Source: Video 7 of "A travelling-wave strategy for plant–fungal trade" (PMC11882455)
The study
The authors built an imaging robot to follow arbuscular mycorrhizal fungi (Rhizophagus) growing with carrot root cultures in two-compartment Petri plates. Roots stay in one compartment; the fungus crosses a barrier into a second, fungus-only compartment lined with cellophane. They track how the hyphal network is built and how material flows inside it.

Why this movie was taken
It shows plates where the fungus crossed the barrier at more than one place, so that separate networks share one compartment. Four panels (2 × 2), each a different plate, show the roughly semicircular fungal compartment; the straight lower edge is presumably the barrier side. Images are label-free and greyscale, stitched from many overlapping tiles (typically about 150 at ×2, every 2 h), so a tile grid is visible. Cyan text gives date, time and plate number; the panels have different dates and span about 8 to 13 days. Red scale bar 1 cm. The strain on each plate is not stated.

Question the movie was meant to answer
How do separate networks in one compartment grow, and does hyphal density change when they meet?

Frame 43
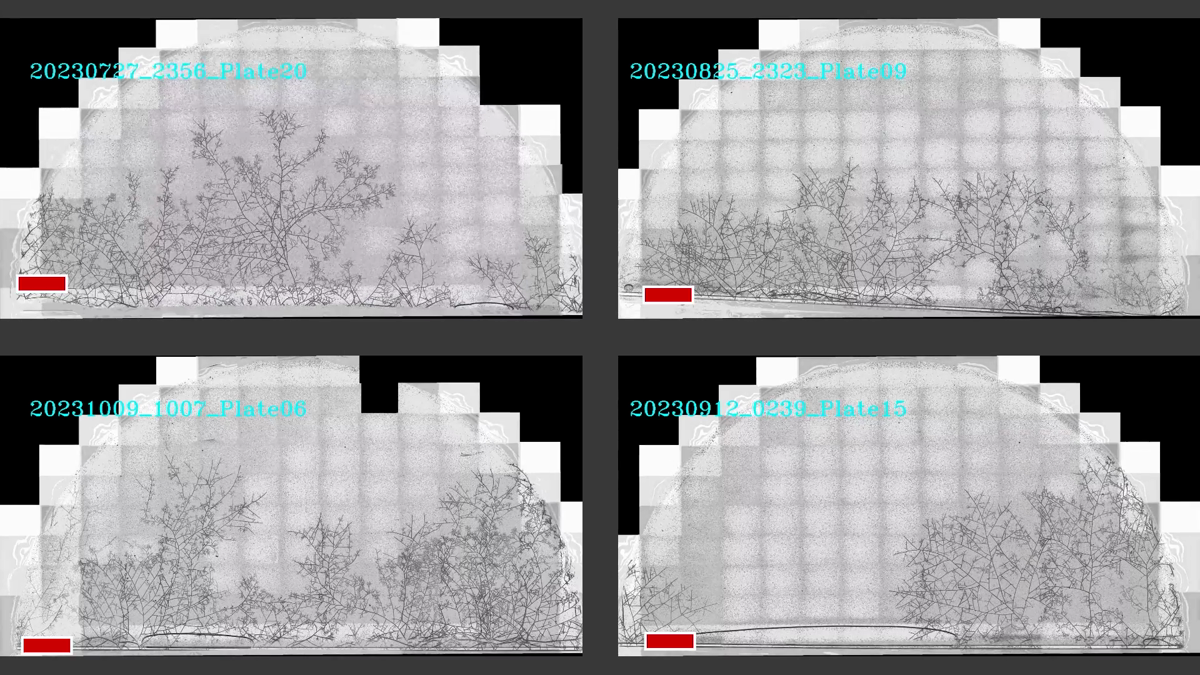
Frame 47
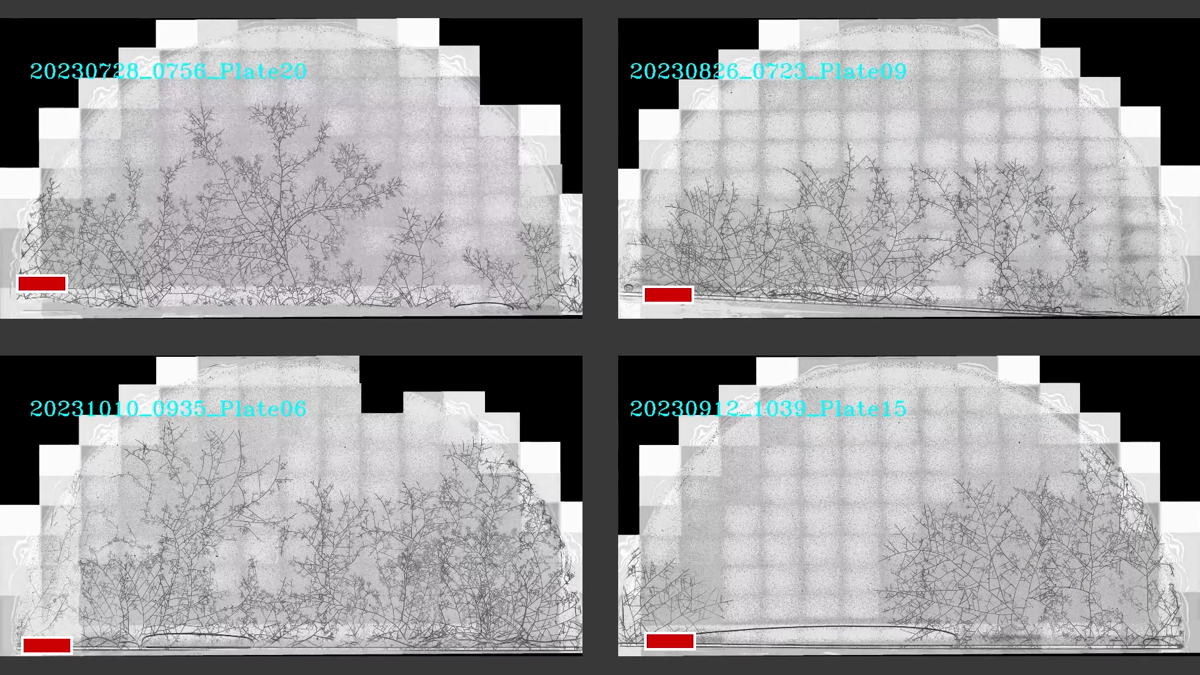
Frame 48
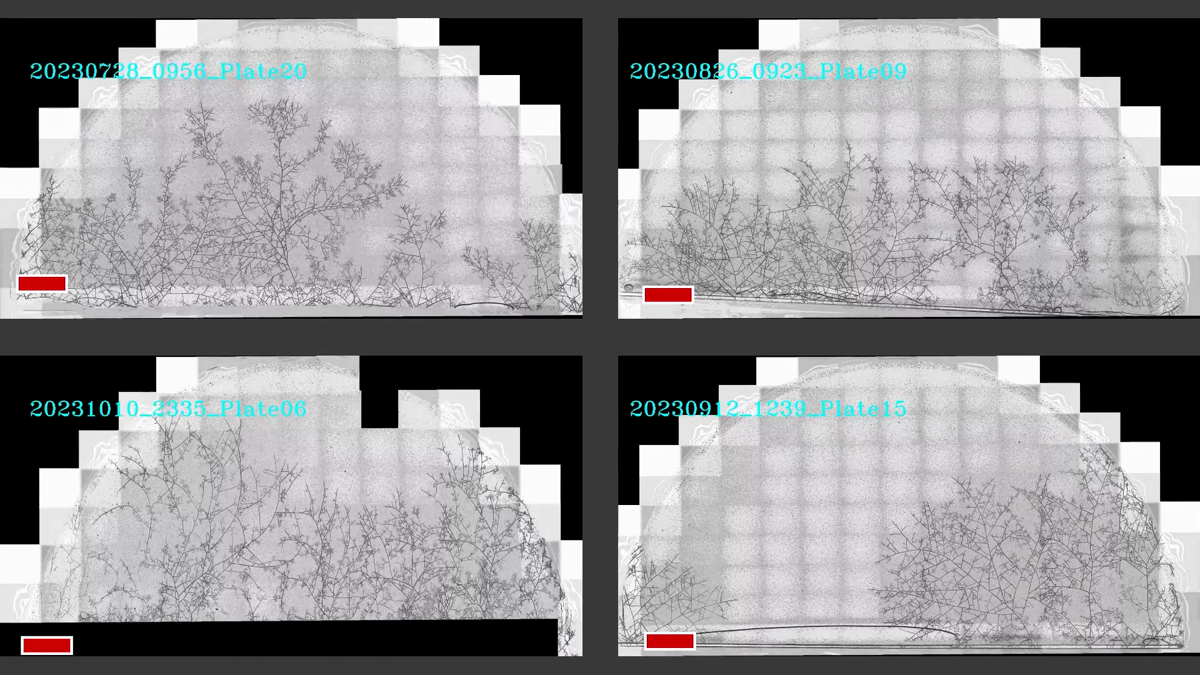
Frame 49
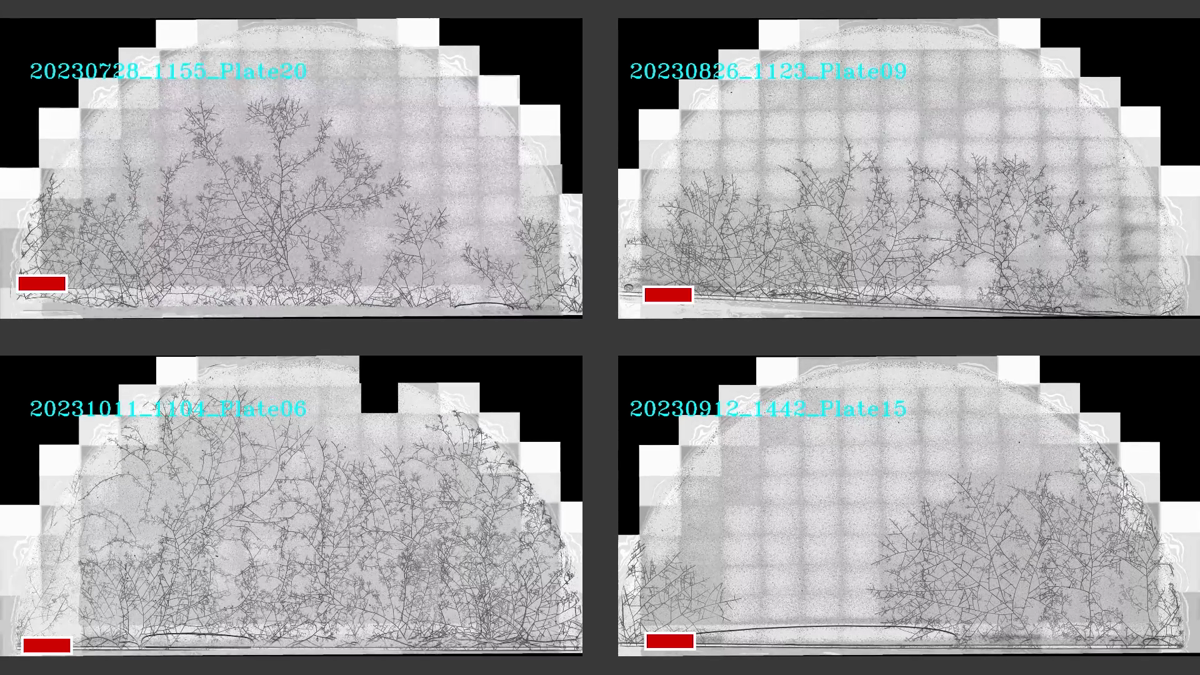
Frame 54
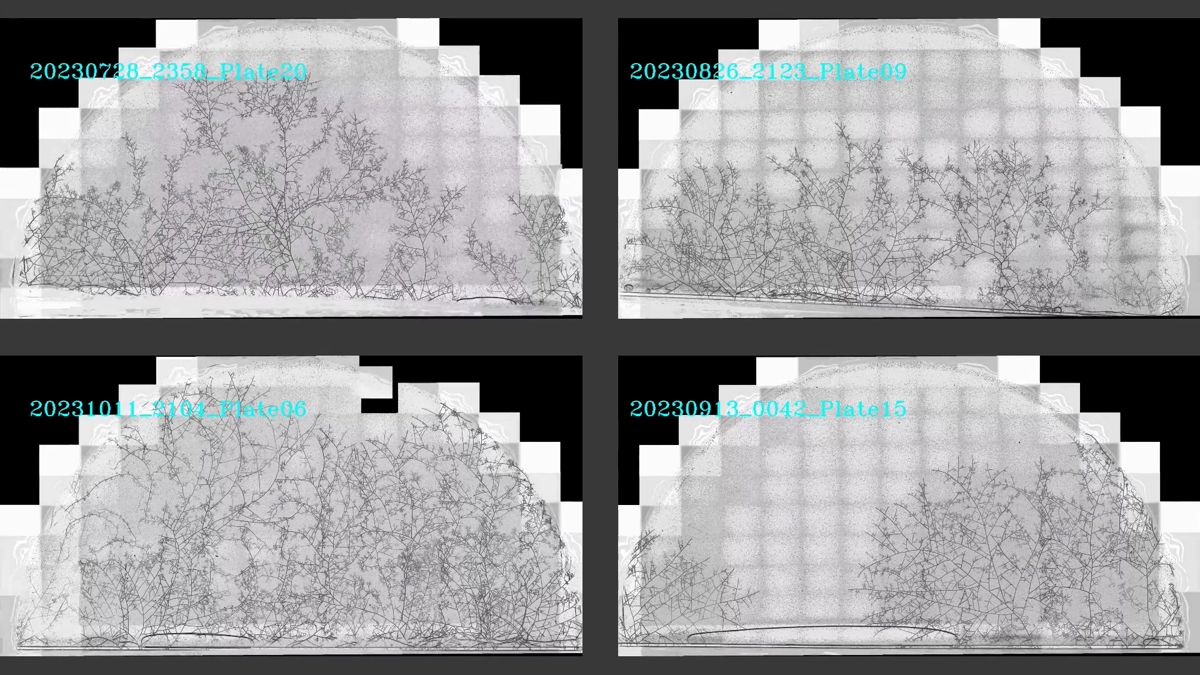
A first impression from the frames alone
Rounded bare pockets stay uncolonised for days inside a living, otherwise filled network. Seen: pockets are enclosed early (Plate09 by about frame 43) and keep nearly the same outlines to the end. Only a faint hypha enters one late on Plate09, while tips elsewhere cross similar or larger distances at about 0.2-0.5 mm per hour. Reach and general carbon supply therefore do not explain the gaps. Inference: a local factor blocks infilling, such as phosphate depletion by surrounding hyphae, a diffusible inhibitor, too few competent tips, or a physical defect such as a cellophane blister. A simple fill-to-uniform-density rule does not predict stable holes.

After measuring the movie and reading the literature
Fungal network leaves gaps after growth stops
A few gaps about 4 to 6 mm wide in these fungal networks stay nearly empty for days, but on the two plates that could be measured cleanly infilling fades 20- to 30-fold across the whole older network, so the gaps need not be specially blocked patches.

An arbuscular mycorrhizal colony spreads as a front of growing tips. The first reader noticed rounded clearings that stayed open for days behind it and proposed that something local keeps hyphae out. That cause is untested: no phosphate, inhibitor or tip data exist for any pocket.

The clearings are real on Plate09, where 4 of 4 hold nearly constant width, two of them for about 200 h. One gains a thin hypha after about frame 125, and the tested upper-canopy pocket shows none even in averaged frames. On Plate20 the description is too strong: a faint hypha crosses one of two pockets, and the image jumps at frame 107. The bright round look is an illumination pattern that empty tiles show before the fungus arrives. The printed bar gives 7 to 10 mm, but tile pitch suggests 4.5 to 6 mm.

"Open" does not imply "blocked". The reader compared pockets with tips at the front; the fair comparison is network of the same age. Among enclosed gaps picked at frame 76 on Plate09, without regard to fate, 9 of 9 kept their width, including 5 of 5 that are not the named pockets. On Plate15 only 6 of 12 did at frame 76, while fronts were active, and 9 of 11 at frame 91. The daily chance that nearby empty space fills fell from 8.1% to 0.26% with age on Plate09 and from 5.0% to 0.22% on Plate15.

A simulation with tip branching and fusion, but no nutrient or inhibitor, left lasting enclosed gaps in 12 of 12 runs at about 1 mm/mm2 and in 7 of 12 at higher density. The source supplies the mechanism: new tips emerge only near growing tips, and tip density falls to near zero behind the front. Its analysis of these plates averages over rings, which hides gaps.

Several results pull the other way. Named pockets filled less than other space in most age classes, although they were chosen because they stayed empty. Two exceed a shuffled-block null. Plate15 has few gaps as large, and one fully ringed gap there shrank from 7.6 to 3.9 mm. Plate20 rates outside pockets did not fade to the same low level, but that plate shifts. The simulation keeps only 12 of 31 gaps at high density.

So the clean claim covers two plates: infilling fades across the older network, and pockets are compatible with that. Phosphate depletion may contribute to the general stop. What is new beyond the source paper is only gap size and persistence, of modest interest.

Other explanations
1. Local phosphate depletion or a diffusible inhibitor as the main pocket-specific cause: about 0.13. For: pocket pixels fill less than others (selection-biased); agar phosphorus falls to near zero over 9 days; the SI suggests a secreted or depleted cue may lower branching at high density. Against: non-pocket enclosed gaps freeze as well (5 of 5), the decline is network-wide, and a model without nutrient makes similar gaps. The needed test, phosphate inside and outside or added to single pockets, cannot be run here. A general nutrient contribution to the stop is not excluded.
2. Hyphae too fine to resolve fill the pockets: about 0.07 overall. For: true in part for Plate20 A, with thin hyphae late in Plate09 A. Against: averaged Plate09 C shows none. Raw tiles are needed and not available.
3. Physical defect such as a blister or bubble: about 0.03. Against: nothing marks the future pockets on frame 1, and hyphae later enter P09 A and P20 A. Not inspected at high magnification.
4. Tile-brightness artefact creates the emptiness: about 0.02. It creates the bright look only.
5. The reader's point that a simple fill-to-density rule cannot leave stable holes holds for a local logistic fill, but not for a rule in which only tips make tips.

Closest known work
Nearest: PMC11882455 (source, opened). Same plates; gives the tip pulse, tip-linked branching and fusion that make frozen gaps expected. What is left as new is only the gap size and persistence on 2 plates and the age-dependent infilling rate.
PMC12891005 (opened by keyword): phosphorus depletion follows network surface area; the passages read contain nothing on persistent pockets.
PMC12712441 (AM mycelium review, opened by keyword): the passages read do not describe persistent pockets.
PMC10213032 (Podospora anserina, opened by keyword): differs, since lateral branching on older hyphae densifies the network behind the edge.
PMC7035296, PMC9938072, PMC11283409: search results only, not opened.

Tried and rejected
Block-shuffle null: the largest pockets exceed it, but it destroys tree structure, so not used alone. Pocket against elsewhere infilling: went mostly against my reading, but pockets were selected by outcome, so it was replaced by gaps chosen at a fixed time. Plate20 infill rates: outside pockets they do not fall to the low levels seen on the other plates (3-6 px: 10.2% at youngest age, 3.8% at oldest), which is opposite to the claimed fade; not used because of registration shifts and the frame 107 jump. Plate06 late frames: repeated footage. Printed scale bar: judged too generous against tile pitch. First simulation replaced by one with a persistence count; at the highest fusion setting it left gaps larger than any on Plate09. Front position in the left columns unusable.

